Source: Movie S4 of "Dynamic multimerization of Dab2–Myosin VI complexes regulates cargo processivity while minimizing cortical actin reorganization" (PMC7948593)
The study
The authors use purified proteins to examine how Dab2 binding affects myosin VI dimerization and movement, and how motors in different states act on a dense actin network like the one near the plasma membrane.

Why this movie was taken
It belongs to the cell-free "minimal actin cortex" assay. Biotinylated actin filaments are attached through neutravidin to a supported lipid bilayer on glass. The motor here is a myosin VI lacking its cargo-binding domain (pig residues 1 to 992) and permanently dimerized by a GCN4 leucine zipper, added at 200 nM with 2 mM ATP; no Dab2 is listed. Single grayscale panel: the signal is actin, labelled with Alexa-647 phalloidin according to the methods; the motor is not shown. Epifluorescence, 100x objective, 1 frame per second for 5 min. No clock or scale bar is visible in the two frames checked.

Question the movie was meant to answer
Does the constitutively dimeric motor affect the arrangement of the actin network over time, and if so, how?

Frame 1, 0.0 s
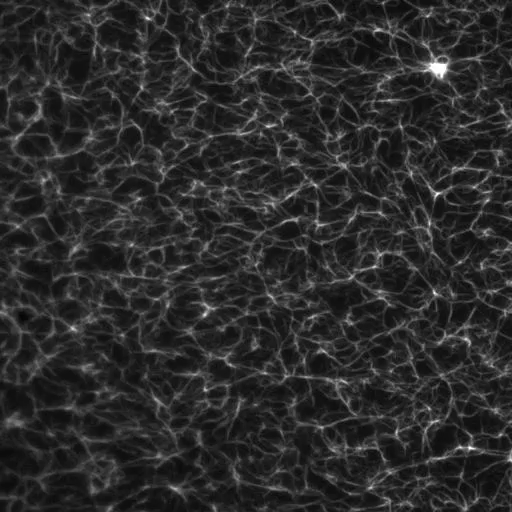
Actin filaments here form a simplified stand-in for the cell cortex: they are biotinylated and held through neutravidin on a lipid bilayer, so they lie nearly flat yet can probably still shift as their anchors drift in the fluid membrane. Phalloidin both labels and stabilises them, so rearrangement should reflect filaments being moved rather than polymerising or turning over. The unseen motor, myosin VI, is known to walk toward actin's minus (pointed) end, opposite to most myosins. The zipper pairs two heads permanently and the cargo-binding domain is absent, so this construct tests dimerization without Dab2. With millimolar ATP, a dimer could walk along one filament or bridge two; if the bridged filaments differ in orientation, its stepping could slide them and build tension. The test is whether that reorganises the network or whether the motors merely walk over it.

At present the actin is a continuous, densely interwoven mesh spanning the field. Filaments already converge into brighter strands and star-shaped junctions around small actin-poor gaps, and one very dense clump has strands radiating from it. These could be early motor-driven gathering, or bundles and aggregates from assembly; a single frame without a pre-motor view cannot tell.

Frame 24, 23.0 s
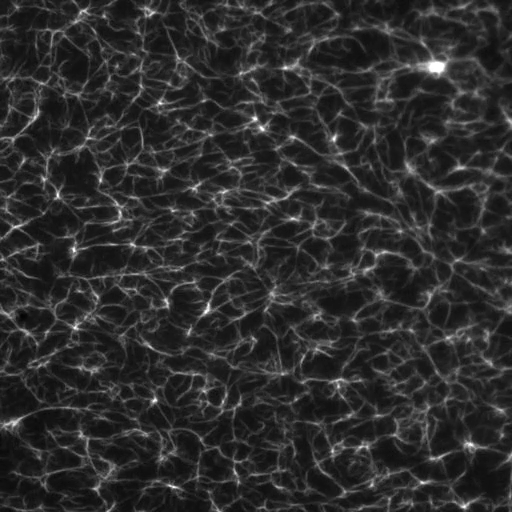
The actin network is now contracting locally: filaments are drawn into compact foci and thicker strands while the mesh between them thins and its gaps widen. In the mesh below and to one side of the original dense clump, a loose junction tightens into a bright node by about 15 s, and a pair of foci condenses nearby by 19 s; longer strands straighten or shift alongside. The clump itself stays in place, and the network still spans the field, so contraction is scattered rather than directed toward one centre. Focus also changes across the field, so I rely on altered connections rather than sharpness.

The simplest reading is that dimers bridge neighbouring filaments and pull as they step. Walking toward pointed ends could gather those ends in the foci, but polarity is not visible here. Passive crosslinking could also bundle actin; without a motor-free or ATP-free comparison, these frames cannot exclude it. Persistent rearrangement does argue against motors merely walking over an immobile network.

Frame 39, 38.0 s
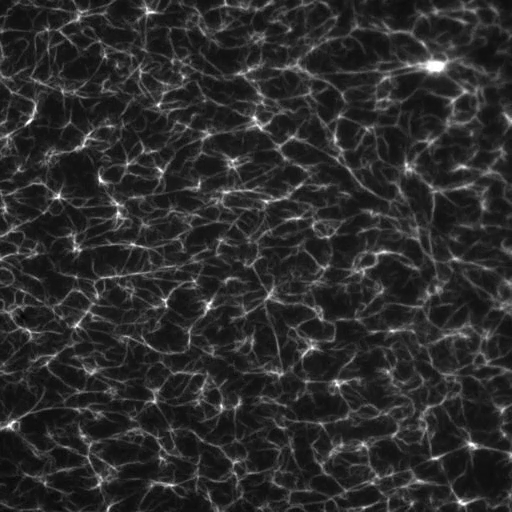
Filaments keep gathering at local foci, and the actin around each focus is becoming simpler: many fine filaments give way to a few thicker, straighter arms. The central junction shows this best. At 23 s it is a loose star of fine filaments; by about 30 s it is a tighter node, and by 33–38 s it holds a few distinct strands, including a straight one linking it to a junction below. Straight arms suggest the node is under tension from several sides, which would explain why it stays nearly in place as it condenses.

Beside it, a long curved bundle loses its reach between about 28 and 33 s, leaving a compact focus and a separate fragment. Probably motors reeled filaments in until a weak link slipped or broke, since phalloidin makes depolymerisation unlikely. Bundling alone could zip filaments together, but this shortening and separation fit active pulling better, without proving it. The large clump stays put, so contraction remains local.

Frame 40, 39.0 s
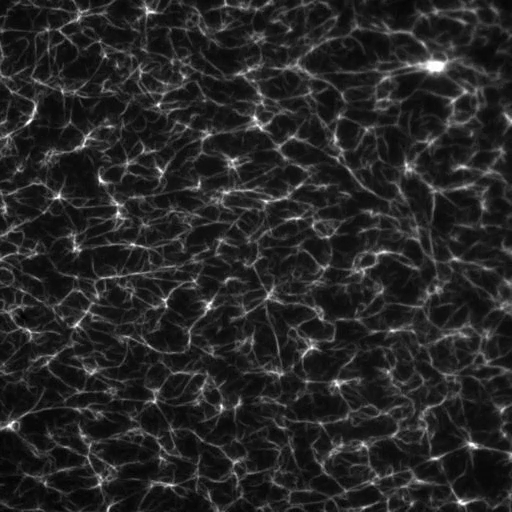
The actin network holds essentially the same arrangement over this single second: the foci, the strands joining them and the gaps between them all persist, and no strand clearly snaps or is reeled in. The central node keeps its few arms, and the star-shaped focus above it still has its short, splayed filaments, so any tension there is being carried without a visible break.

This stillness fits slow, cumulative contraction. In single-molecule work, myosin VI dimers take roughly 30 nm steps and move at a few hundred nanometres per second or less, so even unhindered motors could shift a filament only slightly in one second. Here, membrane anchors and opposing pulls from neighbouring filaments probably slow it further. So short a pause cannot tell a loaded, contracting network from a passively crosslinked one; that still depends on the shortening and regrouping seen over many seconds.

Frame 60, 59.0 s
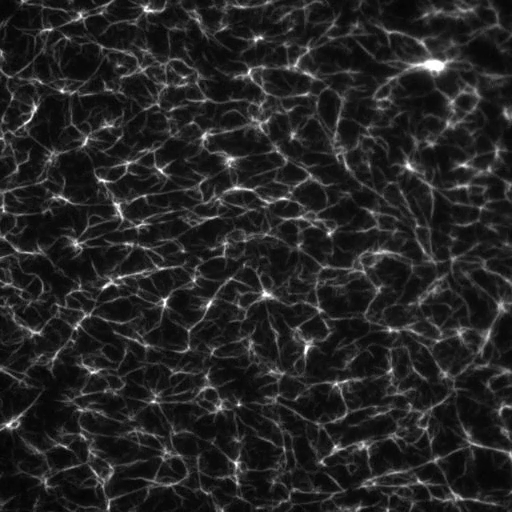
Actin keeps gathering, but links are also being lost, so the network is remodelling rather than simply tightening. Above the central node, a frayed tangle of filaments gathers over about 10 s into a thick, arched bundle, and a long thin strand nearby becomes denser toward one end. The central node grows more compact, although its straight lower arm has become fainter and splayed, so that arm is probably no longer taut.

Elsewhere connections give way. A junction above the arch loosens into a frayed patch, a neighbouring junction becomes an isolated star by about 49 s, and the large clump loses its long straight link to the mesh beside it, keeping a curved arm instead. Probably dimers pull unevenly, and filaments regroup when a weak attachment slips or a motor lets go. Passive crosslinking could explain the zippering, but explains the lost links less readily. Filament breakage and slippage cannot be told apart here.

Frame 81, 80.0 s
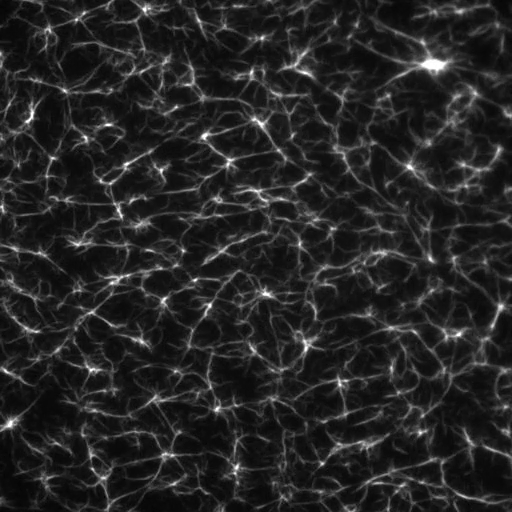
The actin is sorting into taut connections and failed ones. In the mesh above the central node, a loose tangle condenses by about 70 s into a compact focus, and the strands joining it to its neighbours straighten into an angular frame. The foci barely approach one another, so the dimers are probably taking up slack between nodes that membrane anchors and opposing pulls hold in place. Below this frame, curled filaments align over roughly 10 s into one oblique bundle, which passive zippering could also produce.

Other links fail: a junction nearer the dense clump loses its bridge to the next one by about 70 s, and a long straight strand, intact at 76 s, has a gap by 80 s, with a short frayed piece left on one side. Slow straightening followed by a quicker break fits tension building until a weak overlap or anchor yields. Severing, slippage and motor detachment remain indistinguishable here, and recoil is not resolved.

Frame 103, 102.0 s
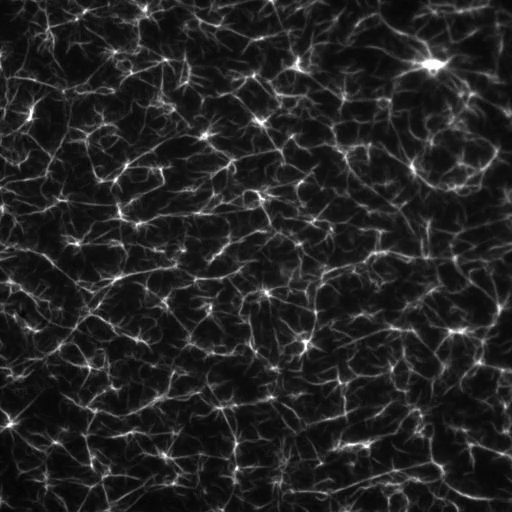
The network is still trading connections: one taut link gives way while slack filaments nearby are drawn into new ones. In the angular frame, the straight strand between the two upper foci thins steadily through the 80s, is only a faint thread by 90 s and is gone by about 92 s. Short splayed filaments remain on the focus opposite the one that condensed earlier, some of them already there before the link was lost. Such gradual thinning fits filaments slipping out of an overlap one after another better than a single snap. Both foci then stay almost in place, so membrane anchors or their remaining arms probably carry the load; losing that link did not trigger wider collapse.

Below the frame, a band of loose filaments condenses into a compact node with a distinct arm. By 91 s a filament beside it has bowed into a small hoop, which opens into a shallower arch by 102 s. Such bending suggests compression, as expected if motors slide one part of a filament while another is held, though a filament being pulled in sideways could look similar. Over the same period, a frayed focus gains a long, straight strand across the mesh. Passive bundling could straighten that strand, but explains the hoop and the lost link less easily.

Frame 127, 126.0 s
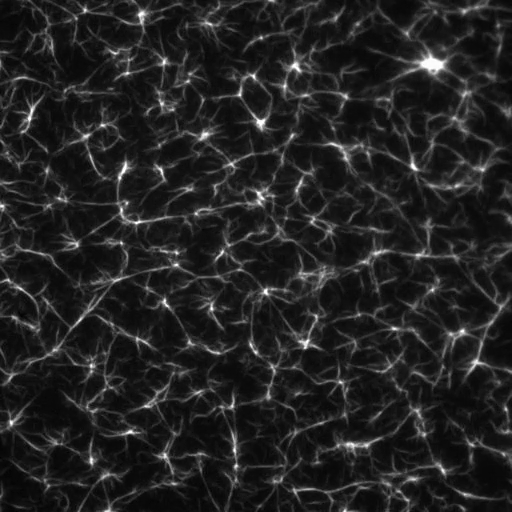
The actin network keeps concentrating load into fewer, thicker bundles, and losing long-range connections as it does so. Beside the angular frame, separate strands merge into one smooth J-shaped bundle, its angular corner rounding as slack filaments join it. The long strand linking the bundle's upper end to a neighbouring focus thins by about 118 s and is gone by 122 s, yet that end stays nearly in place, so its remaining arm and membrane anchors probably hold it. At the bundle's far end, a small actin loop closes up beside a brightening focus and is squeezed narrower, but is still open at 126 s.

One frame focus loses its straight lower arm by about 114 s, while its upper filaments gather into a closed polygon. Elsewhere, a thick arched bundle frays at its bend by 122–126 s, and the dense clump loses its curved arm. Thickening alone could be passive zippering; loss of long links fits dimers pulling until weak overlaps slip. Such failures probably keep contraction local, leaving clusters instead of collapsing the whole sheet.

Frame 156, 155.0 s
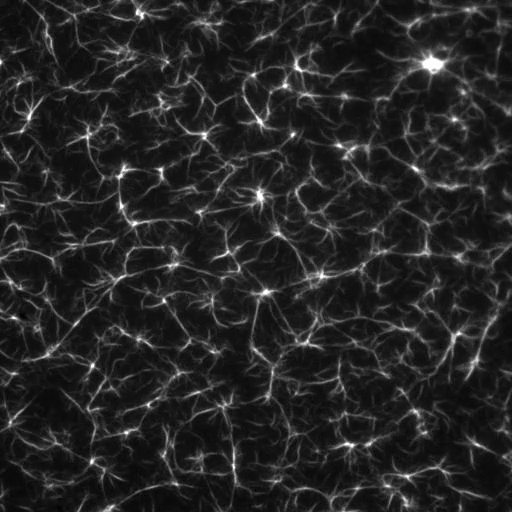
The actin network is now resolving into separate star-shaped clusters, as filaments that lose their outer links are gathered inward. The clearest case is the focus at the far end of the J-shaped bundle. Its long connection to the bundle becomes discontinuous between about 131 and 136 s, the small loop beside it collapses into its core by about 138–140 s, and by 145 s it is a dense centre with short filaments radiating from it. Such an aster is what dimers walking toward pointed ends could build by polarity sorting, although filament polarity remains unseen.

Breakage still goes with reconnection. The bundle's upper end gains a strand to a small neighbouring focus, and the closed polygon opens into a V by 140 s, with one limb redirected to an adjacent node. Beside the central node, a frayed tangle condenses by 145–155 s into a compact junction on a continuous strand. Passive zippering could thicken that strand, but the repeated exchange of partners fits active pulling on weak overlaps better. Nodes barely move, so anchors probably still limit contraction to short range.

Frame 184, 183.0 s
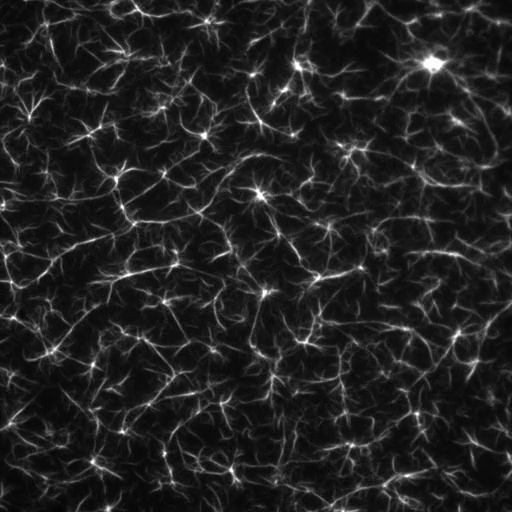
The actin network is breaking long load paths and rebuilding them from filaments freed nearby. The aster beside the J-shaped bundle drops its remaining strand toward the bundle by about 160 s. The bundle's end then joins a loose diagonal strand, which merges by 169–174 s into one smooth, curved cable, and a second branch connects it to a lower junction. The aster keeps its core and later acquires a straighter arm to the next focus, so losing a neighbour does not dissolve it.

A long cable running from the central node toward the side of the field below the dense clump separates between about 164 and 174 s, leaving a short, thick bundle and another isolated segment. The V's redirected limb also comes away from its lower focus by 183 s. Passive zippering could smooth the new cable, but repeated failure and re-capture fit motors pulling on weak overlaps better. Most foci hold position, so contraction still seems local rather than network-wide.

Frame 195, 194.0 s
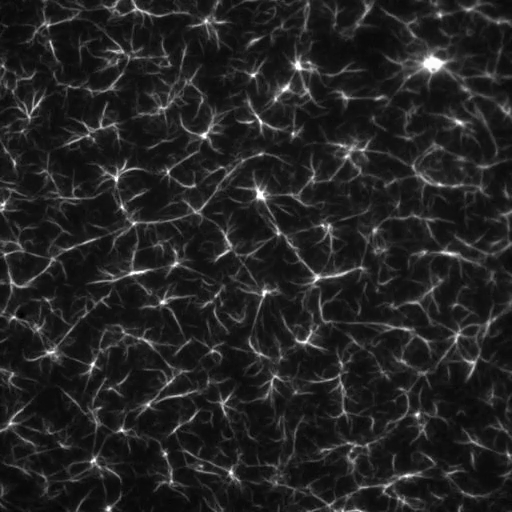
The actin network is still swapping load paths. The aster's lower arm, which faded short of the next thick bundle, becomes a nearly straight, continuous line to it over about 10 s, and a side arm now joins a branched junction as well. The core stays put, so dimers are probably drawing slack filaments into line rather than hauling the aster across the membrane.

Near the far end of the curved cable, a small focus loses links. Its diagonal strand thins and separates by about 192–194 s, leaving a short isolated segment, and its strand toward the neighbouring upper focus no longer clearly reaches it. Meanwhile a new strand links the cable's end to the bundle below.

The cable itself, smooth when it formed, loosens midway into two nearly parallel strands by 192–194 s, so its bundling is at least partly reversible. Transient motor bridges would allow this, as could weak passive contacts; the simultaneous tightening and loss still favour uneven pulling.

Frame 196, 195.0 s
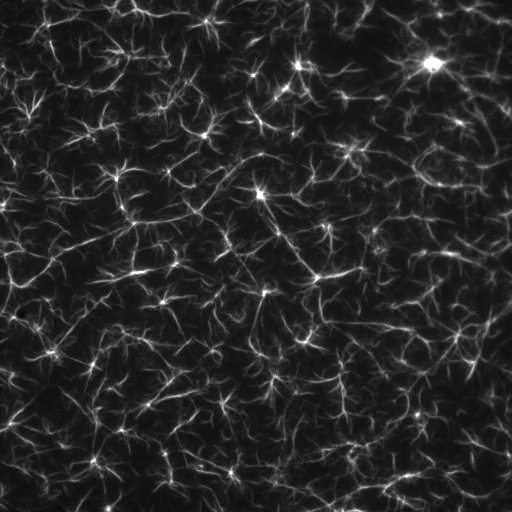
The actin network holds its arrangement over this second. The asters keep their cores and arms, the straight strands between foci stay continuous, and no link visibly forms or fails beyond frame-to-frame flicker. The split midway along the curved cable neither closes nor widens.

The stillness is informative because links had separated only a second or two earlier, yet no neighbouring focus springs back or drifts now. Probably each strand carries little load, or membrane anchors and remaining arms hold the foci and drag damps any recoil; a faster recoil finished between frames would be missed. The network was similarly still at 38–39 s, when its mesh was denser, so losing many connections has not produced obviously faster movement. That fits slow, cumulative pulling by dimers, but one quiet second cannot separate active motors from passive crosslinks.

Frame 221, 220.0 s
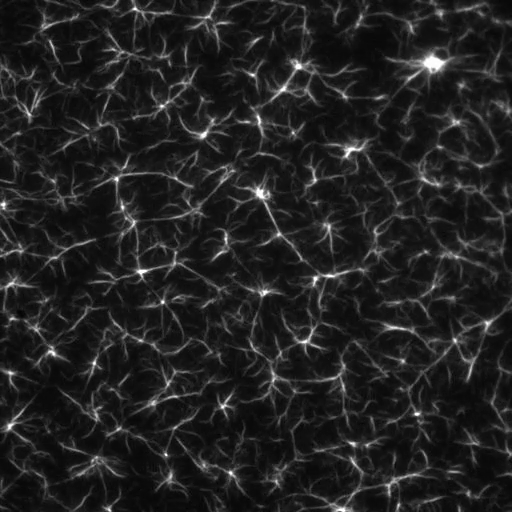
The curved cable now fails where it had already loosened, suggesting that the earlier split was a weak overlap. It stays joined until about 206 s, but by 209 s its arch has separated, leaving the cut end as a frayed fork with a side filament that was already attached there. The arch stays put, so it is probably anchored independently. At the cable's other end, the junction splays and lets go of the cable by 208 s, yet a thin strand bridges that gap again by about 218–220 s, so a lost link can be recovered.

Capture continues alongside: by 208 s a nearby focus joins a small neighbouring junction through a smooth strand, and a loose star beyond the aster condenses into a compact focus by about 212 s. The aster loses its side arm and its core loosens into small loops, while its main arm thins toward the thick bundle. Asters are therefore not simply end points. Dimers probably keep pulling on filaments held by transient bridges; passive crosslinking could explain the zippering, but less readily this continual letting go and rejoining.

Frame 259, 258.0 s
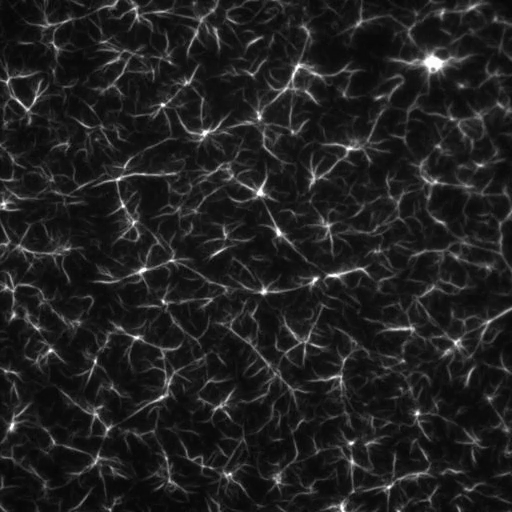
The actin network shows a full cycle of capture, tightening and failure, centred on a focus between the dense clump and the middle of the mesh. A slack, sagging strand reaches from this focus to a small neighbouring star by about 226 s and pulls nearly straight by 245 s, while both ends barely move. Taking up slack between held nodes is what dimers sliding filaments together should do; zippering alone explains it less easily.

On its other side, the focus drops a diagonal strand by 233 s. The clump's loose arm lengthens toward the focus and joins it in one long line by 239 s. That line fades next to the clump at about 252 s and has parted there by 254 s. By 258 s its freed end looks hooked, but the curved limb is a side filament attached there since about 236 s, so the hook by itself shows neither recoil nor curling. The line is also thinning at a second point, so more than one overlap is giving way.

Lower down, a star loses its arm to the thick bundle by 239 s, while the bundle gains a smooth strand to the adjacent aster by about 252 s. Remodelling therefore continues late, without global collapse.

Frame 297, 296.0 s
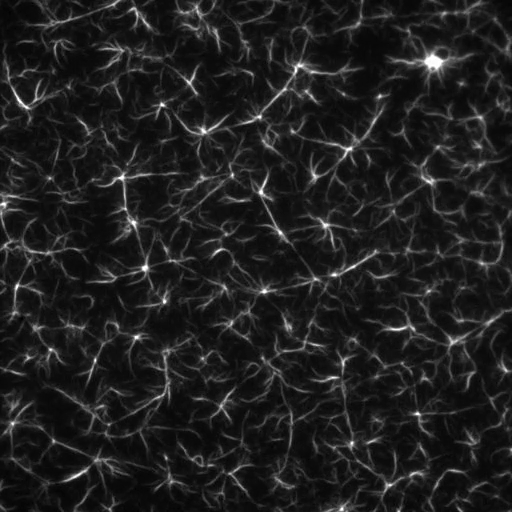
The actin network is still exchanging load paths near the end of the recording. In the middle of the mesh, a short, dense bundle with a kinked free end joins loose filaments beyond it between about 271 and 283 s. It then becomes longer, straighter and less dense, and a thin chain of strands extends from it. Its filaments were probably slid apart under tension, so pulling can draw a bundle out as well as compact it; passive zippering explains this thinning poorly.

The hooked piece near the dense clump comes apart: the line's second weak point gives way by about 262 s, the curved side filament is released by 275 s, and the rest folds into a short, dense rod already lying there. The arm still held by the focus straightens toward this rod by 283–296 s without rejoining the clump. This favours continued pulling, or re-anchoring, over simple loss of tension. Lower in the field, a star drops a diagonal strand by about 270 s, and the freed piece joins neighbouring junctions in one continuous line by 277 s.

Overall, zippered dimers accompany persistent local remodelling into foci and changing bundles without global collapse; motor-free and ATP-free controls are still needed to attribute it to stepping.

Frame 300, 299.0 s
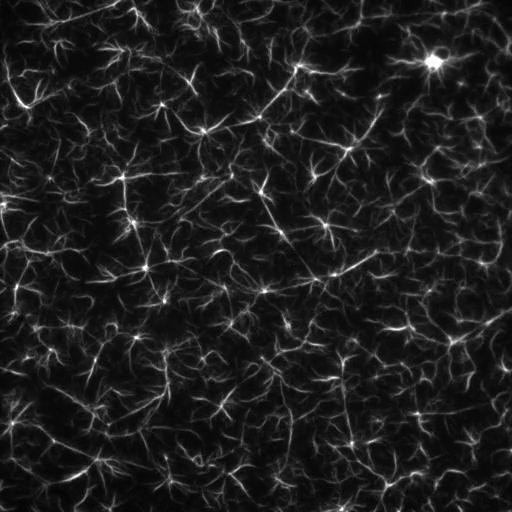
The actin network is still forming links in its last seconds, while its main foci stay put. In the middle of the mesh, a bright focus has an arm that stops just short of a small focus below at 296 s. By 298–299 s the arm reaches it as a thin, continuous curve. A loose strand from a neighbouring focus likewise merges more smoothly into the long diagonal bundle, and a junction nearby gains a faint strand to the star below it.

Neither end of these links moves detectably, so this looks like capture rather than contraction: a free filament tip probably swings or slides into reach and is bridged by a dimer. Thermal motion and passive sticking could do the same over so short a time.

No major link fails here, and the dense clump is unchanged. The recording therefore ends with discrete asters joined by sparse bundles, still exchanging partners and neither fully collapsed nor visibly settled.

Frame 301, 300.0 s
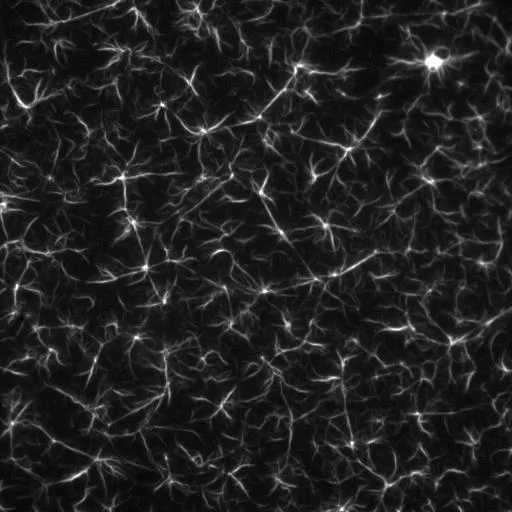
The actin network keeps its architecture over this final second: the asters hold their cores, the main bundles between them stay continuous, and the dense clump does not move. Only fine filaments differ. Beside the central node, a thin diagonal strand looks less continuous partway along, and the free tips around a nearby focus lie at slightly different angles. Because the whole last frame is slightly softer and lower in contrast than those before it, these differences cannot be read as links breaking; loosely held filaments fluctuating thermally could add to them. The links that formed by 299 s are still present.

Anchored asters that stay put while their slack filaments wander fit a network whose rearrangement is local and slow. Whether the zippered dimers are still pulling cannot be judged from one second; that inference rests on the tightening, failure and re-capture seen over the preceding minutes.

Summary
Membrane-anchored actin filaments are probably bridged and pulled by permanently paired myosin VI heads walking toward pointed ends. Phalloidin makes filament turnover unlikely, so the actin is being rearranged rather than regrown. At 0 s the filaments form a continuous, interwoven mesh, already with some junctions and one dense clump. By 59 s they have gathered into foci and thicker strands, and gaps have widened. From about 60 to 130 s, slack filaments straighten or join bundles while other links fail, as when a strand between two foci thins away by about 92 s. By 155 s the network is largely star-shaped clusters joined by sparse bundles, including an aster with a dense core, formed after a small loop collapsed into it by about 140 s. Links keep being captured, tightened and lost: a curved cable forms by 174 s and fails by about 209 s, and a long link to the clump forms by 239 s and parts by 254 s. Many foci stay nearly in place, and the sheet never collapses to one centre by 300 s.

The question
Yes: with the dimeric motor present, the actin network clearly changes. The dense mesh at 0 s becomes foci and strands by 59 s, asters and sparse bundles by 155 s, and a rewired, still sparser arrangement by 300 s. The total traced length of visible strands falls by almost 30% by 150 s. Straightening between nearly fixed nodes (226–245 s) and repeated loss and re-capture favour active pulling over passive crosslinking.

The paper's other movies strengthen this. With Dab2 and full-length myosin VI, the mesh keeps its layout: its pattern at 60 s still correlates at about 0.9 with the start, against 0.3 here. In a two-colour movie of one aster made by the same dimer, motor signal builds up in the core while changing little along the arms, as expected if motors walk inward and collect where filaments converge. With the monomer, a similar small field shows scattered motor spots and no aster. Remodelling therefore goes with permanent dimerization. These are single fields, however; the motor is unseen in this movie, and an ATP-free sample would be needed to show that stepping is the cause.

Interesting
First, foci outlast their links: several stay nearly put while arms come and go. Membrane anchors may pin them, keeping contraction local. I am confident of the persistence, less so of the cause. Varying biotin or neutravidin density and tracking foci would test this.

Second, strand loss and gathering happen mostly in the first 150 s and rearrangement then slows, but it does not stop: the network keeps splitting into smaller connected pieces to the end. This could be fewer filaments left within reach, rising load on anchors, or falling ATP. I am moderately sure of the slowing. Measuring link lifetimes in longer recordings, with ATP regeneration, would separate them.

Third, short, curved filaments lie between asters late on, after a hoop near 91 s. Myosin II filaments can buckle and break membrane-bound, phalloidin-labelled actin at low ATP (PMC3545444). Here, slippage fits the gradual thinning of one link better, and a late hooked end proved to be a side filament already attached, so severing remains a guess. Sparse two-colour filaments, with marked ends, would reveal breakage and also whether pointed ends gather in asters.

